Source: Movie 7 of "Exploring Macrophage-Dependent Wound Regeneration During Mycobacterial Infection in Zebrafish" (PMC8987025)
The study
The authors cut off the caudal fin fold of zebrafish larvae, with or without a prior injection of the fish pathogen Mycobacterium marinum, and follow fin regrowth and the macrophages at the wound.

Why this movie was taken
It is one of three movies describing macrophages at the cut fin without infection; this one covers the latest period. The larva is Tg(mpeg1:mCherry-F): macrophages carry a membrane-targeted (farnesylated) mCherry and appear red. There is no bacterial marker. The fin was amputated at 72 hours post-fertilization, at the posterior limit of the notochord, and the anaesthetised larva was held in agarose. Single panel; confocal stacks with 5 µm steps, shown as maximum projections. The methods give one stack every 5 min; the movie runs from 18 to 30 hours post-amputation (145 frames). No clock is printed. The white bar is 60 µm.

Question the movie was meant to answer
How are macrophages distributed at and near the tip of the amputated, uninfected fin during this period, and does their number, position or shape change?

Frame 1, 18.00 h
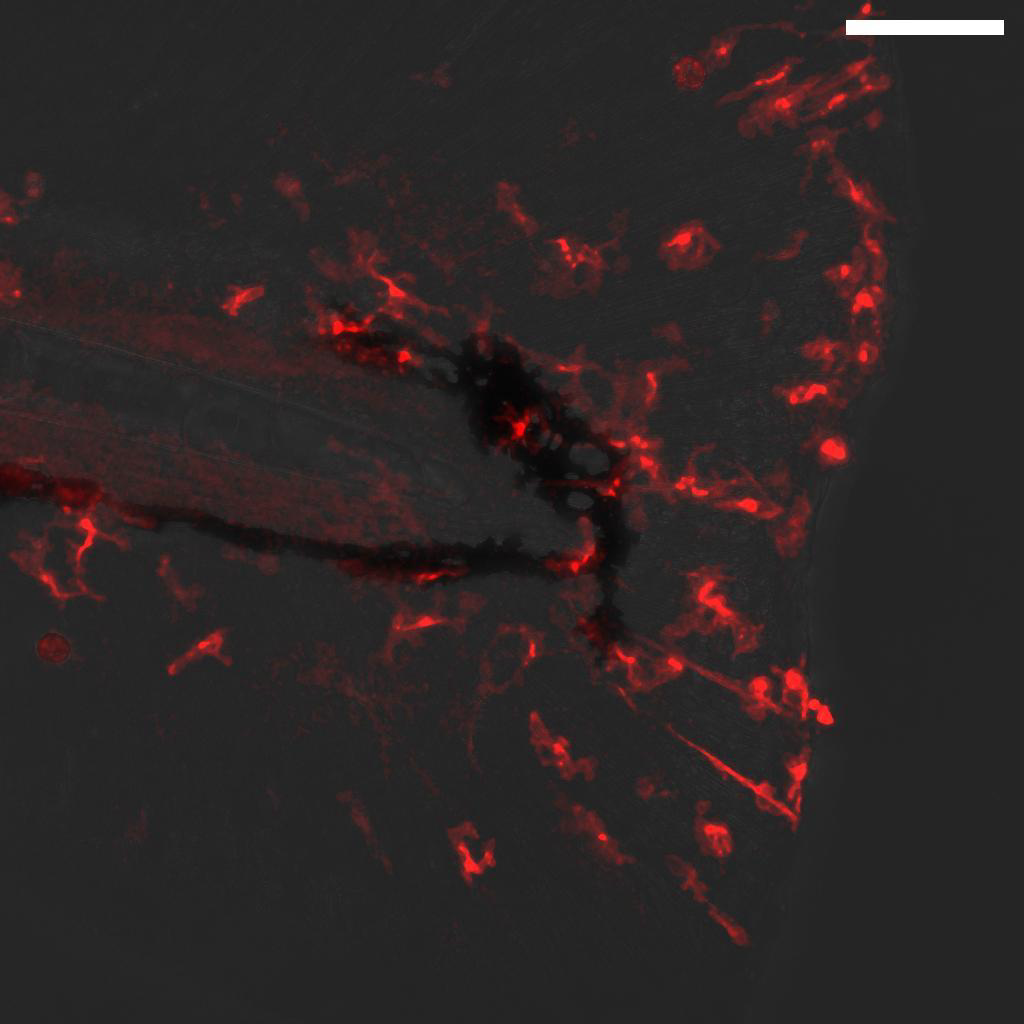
The larval caudal fin fold is two thin epidermal sheets enclosing a narrow space with collagenous spicules (actinotrichia) and sparse mesenchymal cells, supported by the notochord; bony fin rays have not formed yet. After amputation, epidermis seals the stump and mesenchymal and epidermal cells proliferate to rebuild it. In other larvae, inflammatory tnfa-positive macrophages peak near 6 h, tnfa-negative ones between 24 and 72 h, and macrophages stay until regrowth is complete (PMC5596562). Membrane mCherry driven by mpeg1 reports macrophage position and outline here, but not activation state.

At 18 h the macrophages are well past initial recruitment. Many line the distal margin, in a dense dorsal string and a smaller ventral cluster, while others occupy the fold and the pigmented tissue around the notochord tip. Roughly 70–100 µm of fin tissue separates that pigment from the margin. Some may be regrown, but much may simply have been left by the cut: about 40 µm remains 15 min after amputation in another larva of this study. Shapes are mixed: compact, bright cells sit at the edge, branched cells lie further in, and several ventral cells are drawn into long processes directed toward the margin, perhaps guided by the matrix. One frame cannot tell arriving, leaving and resident cells apart; the next 12 h will test whether this edge population persists, disperses or changes shape.

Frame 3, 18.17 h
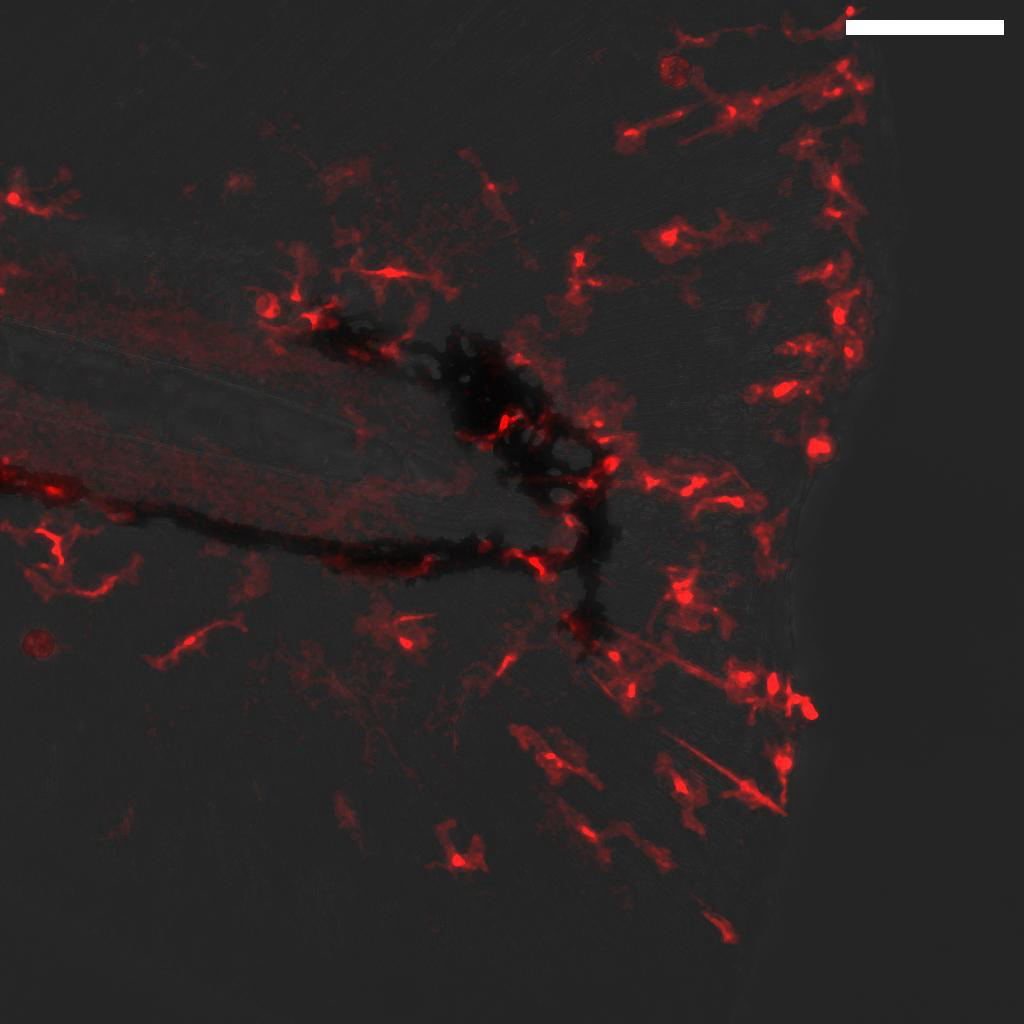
The macrophages are highly motile, but their overall arrangement persists: shapes turn over within minutes while the distal string and ventral cluster stay populated. The larva slides about 7 µm headward, so only movement relative to the pigment counts. By that measure, the rounded cell on the central margin and the bright ventral group barely shift.

Inner cells are far more active. Near the dorsal margin, a spindle-shaped macrophage reaches roughly 25 µm inward, aligned with the fin's long axis and probably guided by actinotrichia. In the ventral fold, a compact cell elongates and moves away from the margin. Beside the notochord tip, another spreads a broad sheet, then draws it back toward the pigment, while a more anterior dorsal cell travels tailward and rounds up. These cycles suggest actin-driven protrusion and retraction as the cells search the tissue.

Movement in both directions argues against a purely inward flow of recruits to the wound, though ten minutes is too short to show net dispersal.

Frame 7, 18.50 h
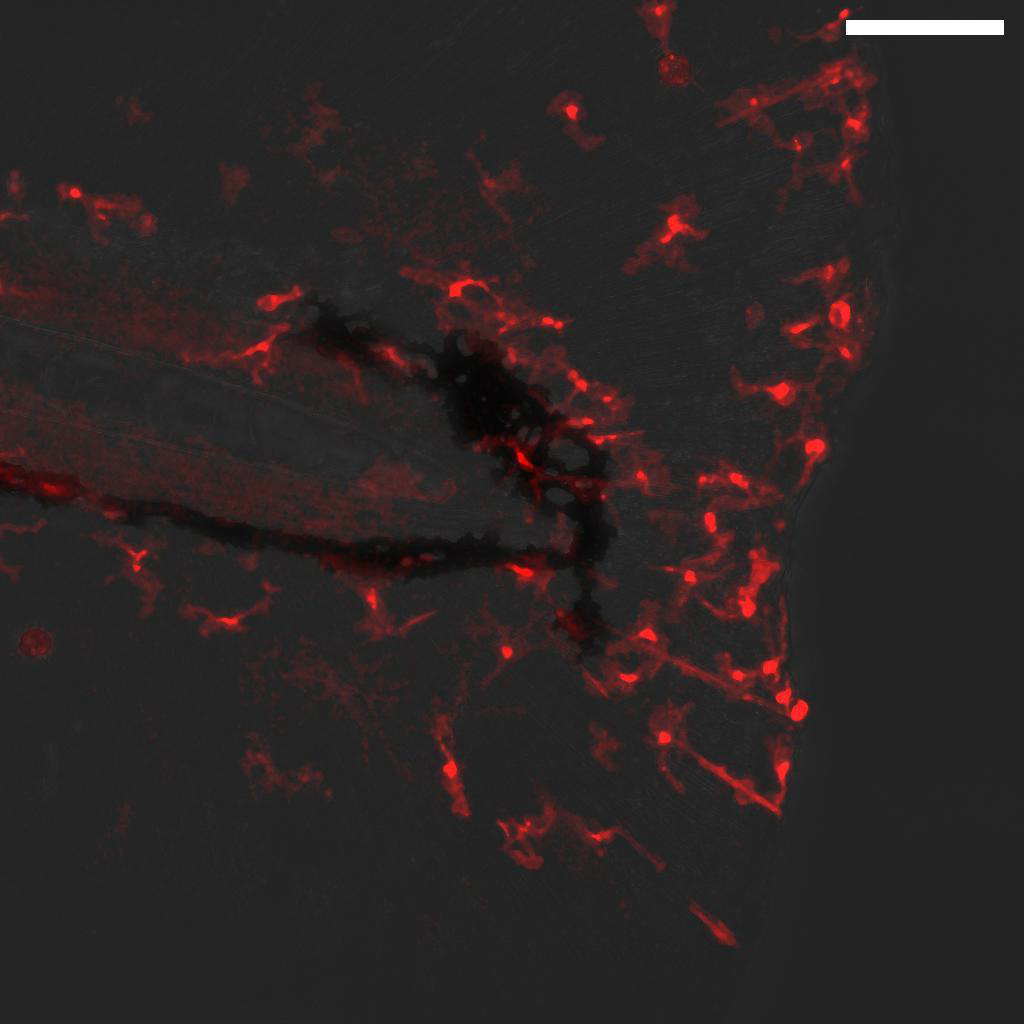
The distal macrophage population is being rearranged from within. With the larva now nearly steady, the movements are real. In the ventral fold two cells pass in opposite directions, one heading ventrally and one dorsally, each about 25–35 µm in 20 minutes. On the dorsal side, the inner end of the elongated string cell pulls away headward by about 20 µm and becomes compact, while two cells near the notochord tip move closer to the pigment. At the margin, a gap opens in the dorsal string.

The two straight ventral processes keep their positions while cell bodies change around them, and both lie nearly parallel to the fine striations of the fold beside them (about 22° against 29°, and 35° against 35°). One neighbouring macrophage moves onto a process's inner end. This strengthens the idea of a fixed guide, probably actinotrichia, along which fin mesenchyme is known to migrate (PMC5805328); bony rays appear later. Elsewhere, a dorsal cell extends a roughly 40 µm process toward the margin and withdraws it within five minutes, so a long process need not mean migration.

The bright ventral edge cell rounds up without leaving, perhaps because it is engulfing debris or is more firmly held there.

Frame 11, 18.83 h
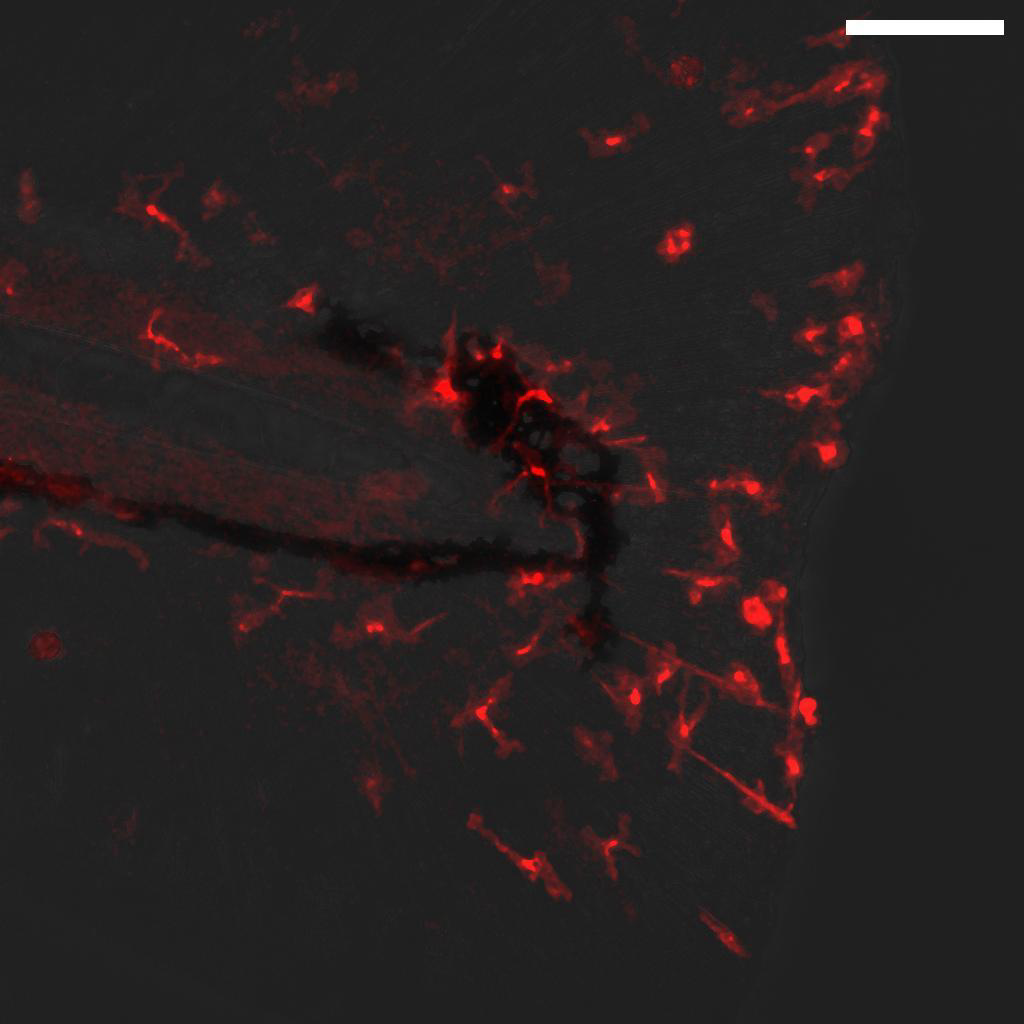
The macrophages keep redistributing without emptying the wound edge. The distal population stays in place, and the dorsal gap persists, while inner cells travel far. One dorsal to the pigment squeezes into a spindle and runs about 35 µm to the pigment's notochord-facing edge, mostly in the last ten minutes (roughly 3 µm/min). Another crawls a similar distance headward along the notochord.

Near the central-ventral margin, a lobed macrophage, or two overlapping ones, spreads into a mottled mass and then condenses into a bright round body. A dorsal-fold cell also retracts its branches and rounds around dark pockets. Engulfment is possible, but pausing or preparing to divide would look similar.

Just ventral to the first of these, cells string out along the margin, suggesting that the edge also guides them. Cell bodies slide off the inner part of the upper ventral process, leaving a thin straight line fixed relative to the pigment. That supports an actinotrichia-like track, still coated by macrophage membrane.

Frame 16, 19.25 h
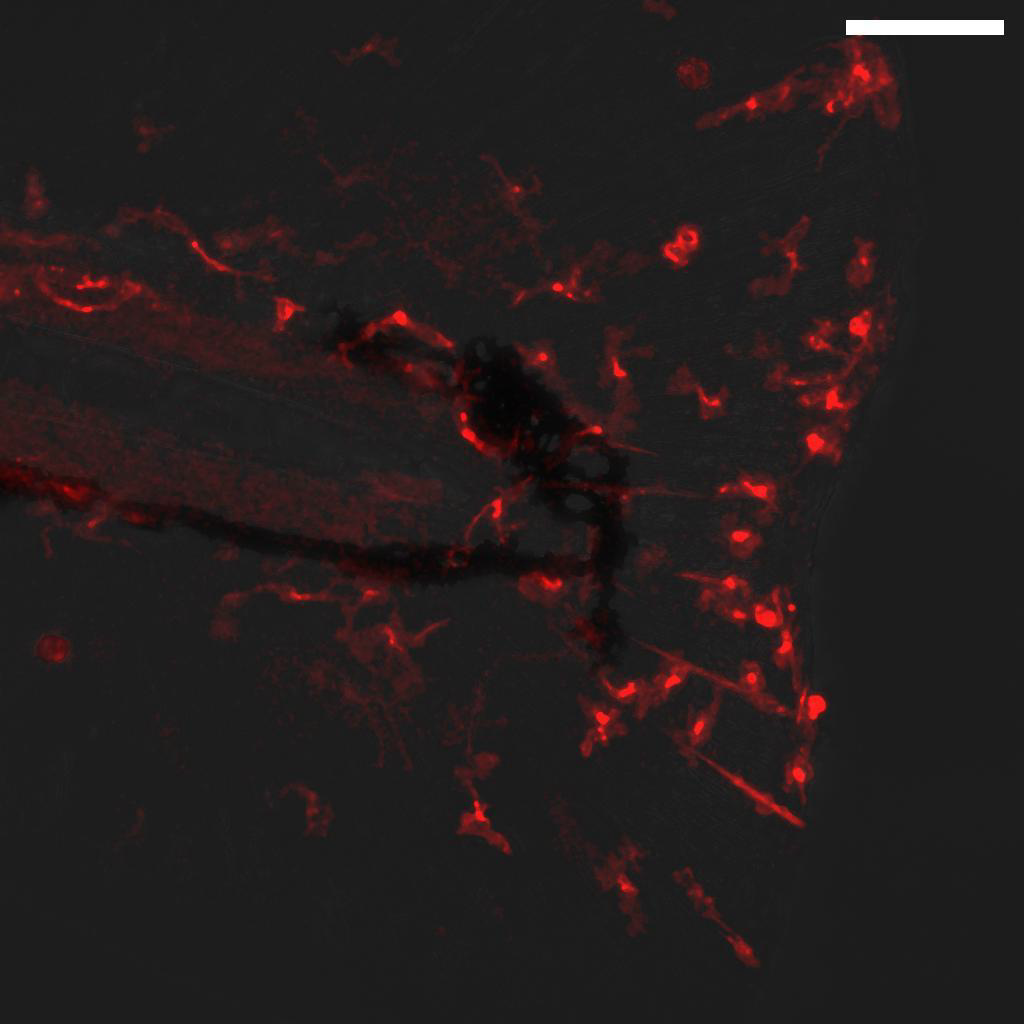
Macrophages are exchanging between the inner fin and the wound edge, which stays occupied because arrivals offset departures. From the dorsal fold, one runs about 50 µm tailward in 25 minutes, fastest near 19.0–19.1 h (roughly 4 µm/min), and trails a process as it meets the dorsal corner cluster. Meanwhile an elongated cell leaves the lower end of that string for the inner fold, widening the gap. Ventrally, one macrophage travels about 45 µm tailward into the distal cluster, while a nearby spindle backs headward by nearly 30 µm.

Macrophages also thin out over the notochord-tip pigment: one crawls headward along its dorsal side, and another, just behind the tip, moves into the fold. A straight, faintly labelled line toward the margin becomes clearer there, perhaps another actinotrichia-like guide.

The rounded dorsal-fold cell is a bright membrane ring around a dark interior until 19.08 h, then becomes two-lobed by 19.17 h. Membrane label would outline a macrophage rounding up to divide in this way, but also one holding large vacuoles or phagosomes. The condensed central-ventral body has not visibly divided.

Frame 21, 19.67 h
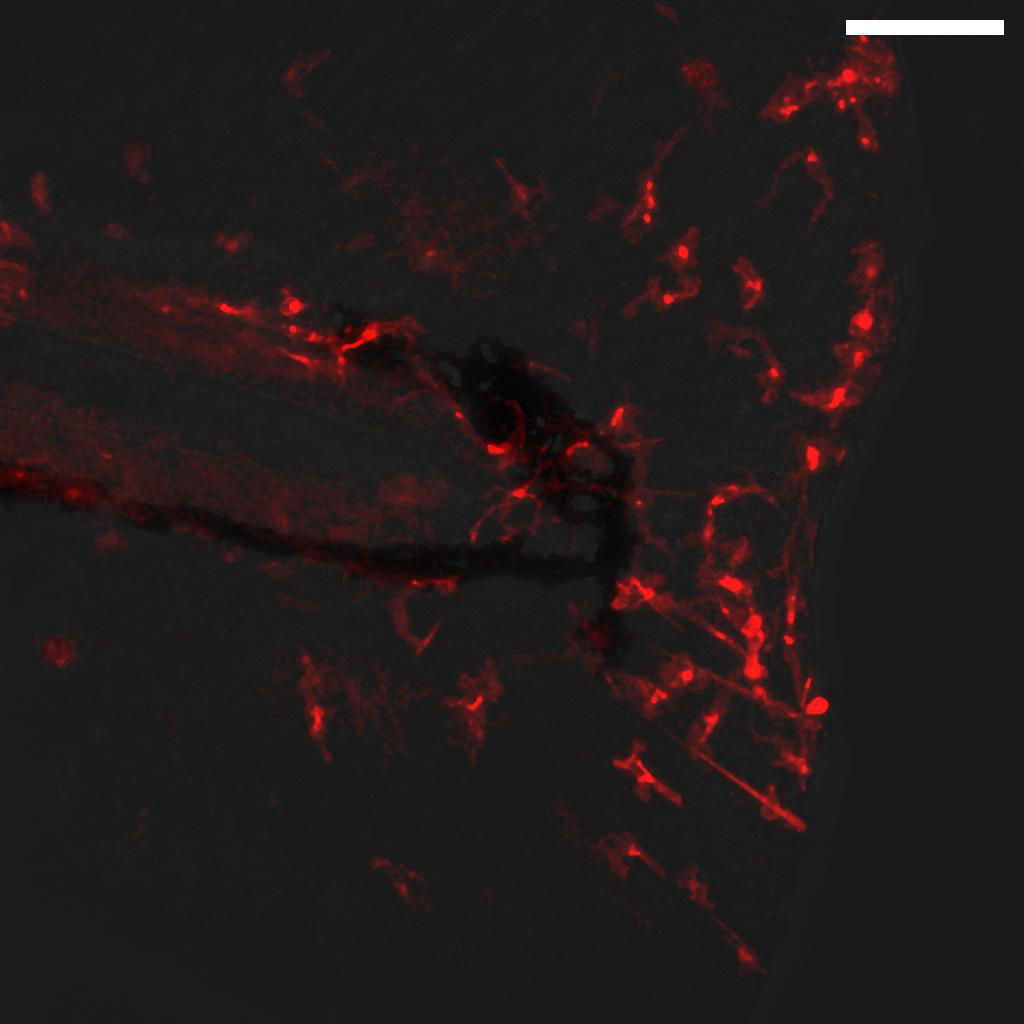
The macrophages keep exchanging positions within the fin while the margin stays occupied. From just ventral to the notochord-tip pigment, one apparently crosses the stripe and heads tailward, covering about 30 µm by 19.50 h before stretching toward the distal ventral group. Another travels about 40 µm dorsally across the ventral fold, away from the fin's edge.

Distal ventral macrophages elongate into thin strands along the margin, almost bridging the space to the dorsal string. This supports the edge as a guide, probably through basement membrane or epidermal contact. The two straight ventral tracks remain, as does the bright round cell on the edge.

The two-lobed dorsal-fold cell stretches into a spindle at 19.33 h and resolves into two bodies, joined by membrane, by 19.42 h; at 19.67 h two branched cells lie about 18 µm apart. Rounding, two lobes and then two bodies fit division at least as well as a vacuole. Without a nuclear marker, and with another macrophage passing close by, it stays unproven.

At the notochord-facing pigment edge, a macrophage stays curled around a pigmented mass for most of this interval, in a nearly closed ring at 19.33–19.42 h, perhaps probing a melanophore.

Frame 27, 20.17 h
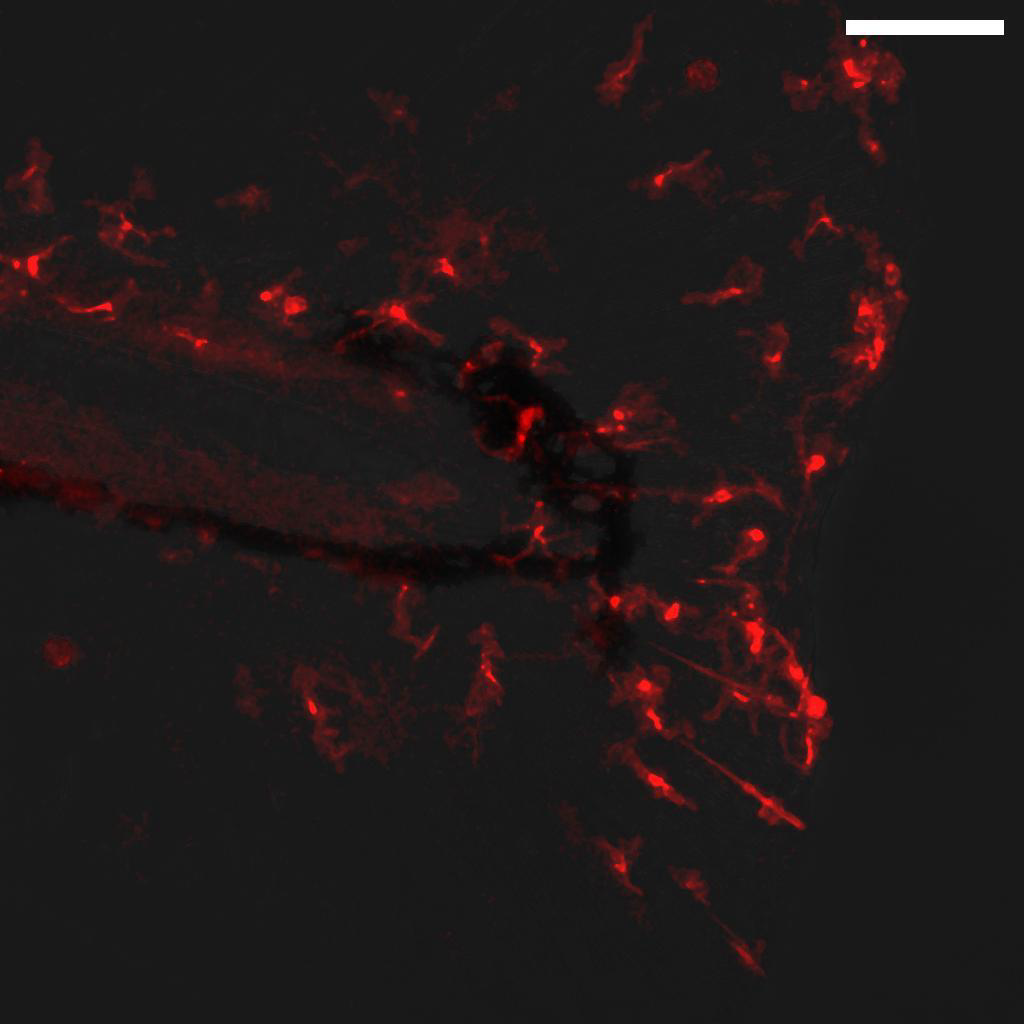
The macrophages keep patrolling while their edge population holds. Its central bridge weakens: the strands toward the dorsal string thin to a faint, broken line that still lingers at 20.17 h, and ventral cells gather beside the bright round cell, which has not moved. The dorsal string also condenses, leaving a faint trailing process. This looks like local regrouping rather than departure.

Just beyond the notochord tip, an arched macrophage collapses its loop by 19.92 h and stretches along the straight line running from the pigment toward the margin. A cell adopting that line strengthens the case for a physical guide; like the striations of the fold there, it follows the fin's long axis, so actinotrichia are likely. The two ventral tracks stay put.

Contact with the pigmented mass continues: a macrophage encircles it at 19.75 h, condenses beside it, then wraps its edge again by 20.17 h. Repeated probing fits better than completed engulfment.

The two dorsal-fold bodies touch in one ring at 19.75 h and are distinct again at 19.83 h. That fits two cells in contact, so division remains possible, but lobes of one cell cannot be excluded. Farther headward, more branched macrophages appear dorsal to the notochord, their origin unclear.

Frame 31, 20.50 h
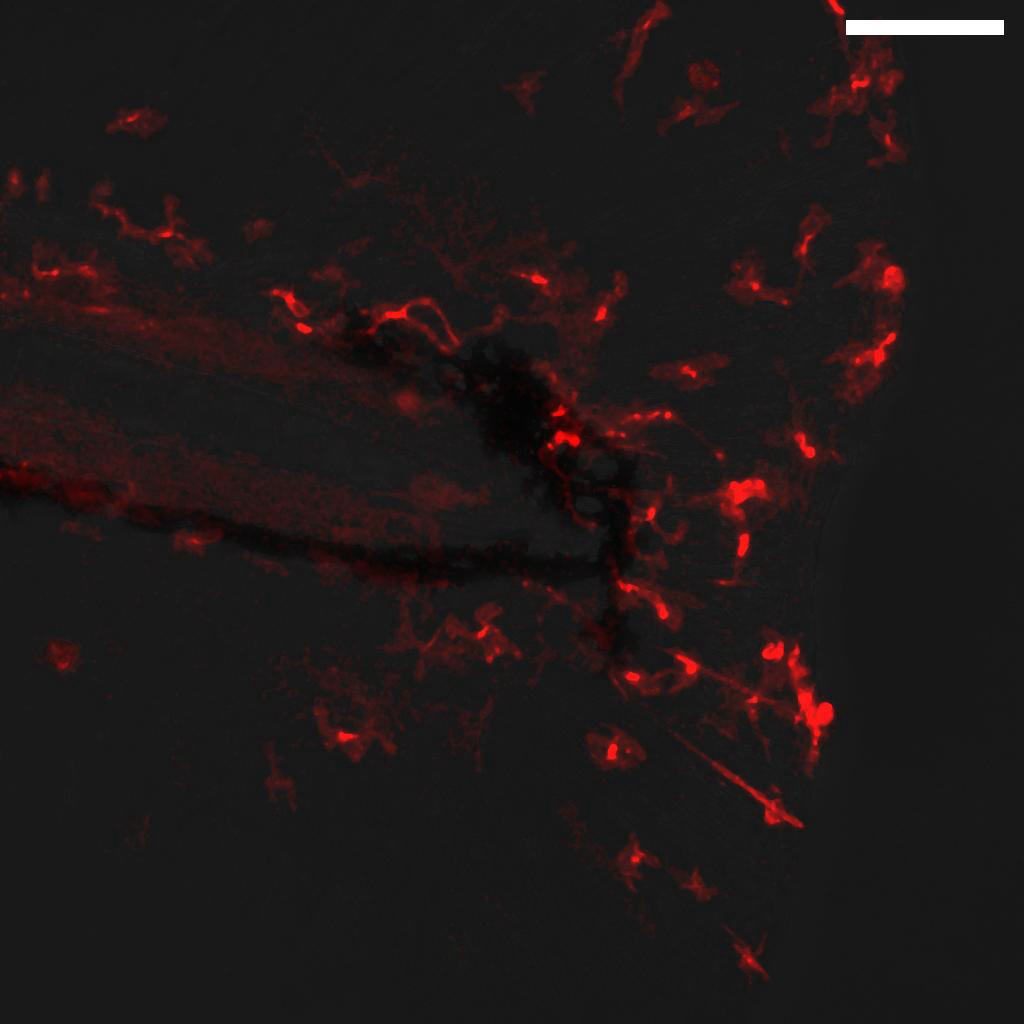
The macrophages keep moving through the fin, with traffic now crossing the pigment around the notochord tip. One branched cell inside it stretches along the ventral stripe at 20.33 h, squeezes through at 20.42 h and emerges in the fin by 20.50 h, about 40 µm from its start. The macrophage wrapping the dark mass releases it and moves tailward, leaving it apparently intact, which favours probing over engulfment.

Other cells move inward: in the dorsal fold, one apparently travels about 55 µm toward the notochord at up to 4 µm/min, and another backs about 30 µm from beneath the dorsal string. The edge clusters persist, and the bright ventral cell stays put.

Near the central margin, two macrophages meet and look merged by 20.33 h, then a bright body separates ventrally. Contact and parting is simplest, though projection may overlap them. The thin strand along the central margin lasts until 20.25 h and then disappears, probably by retraction.

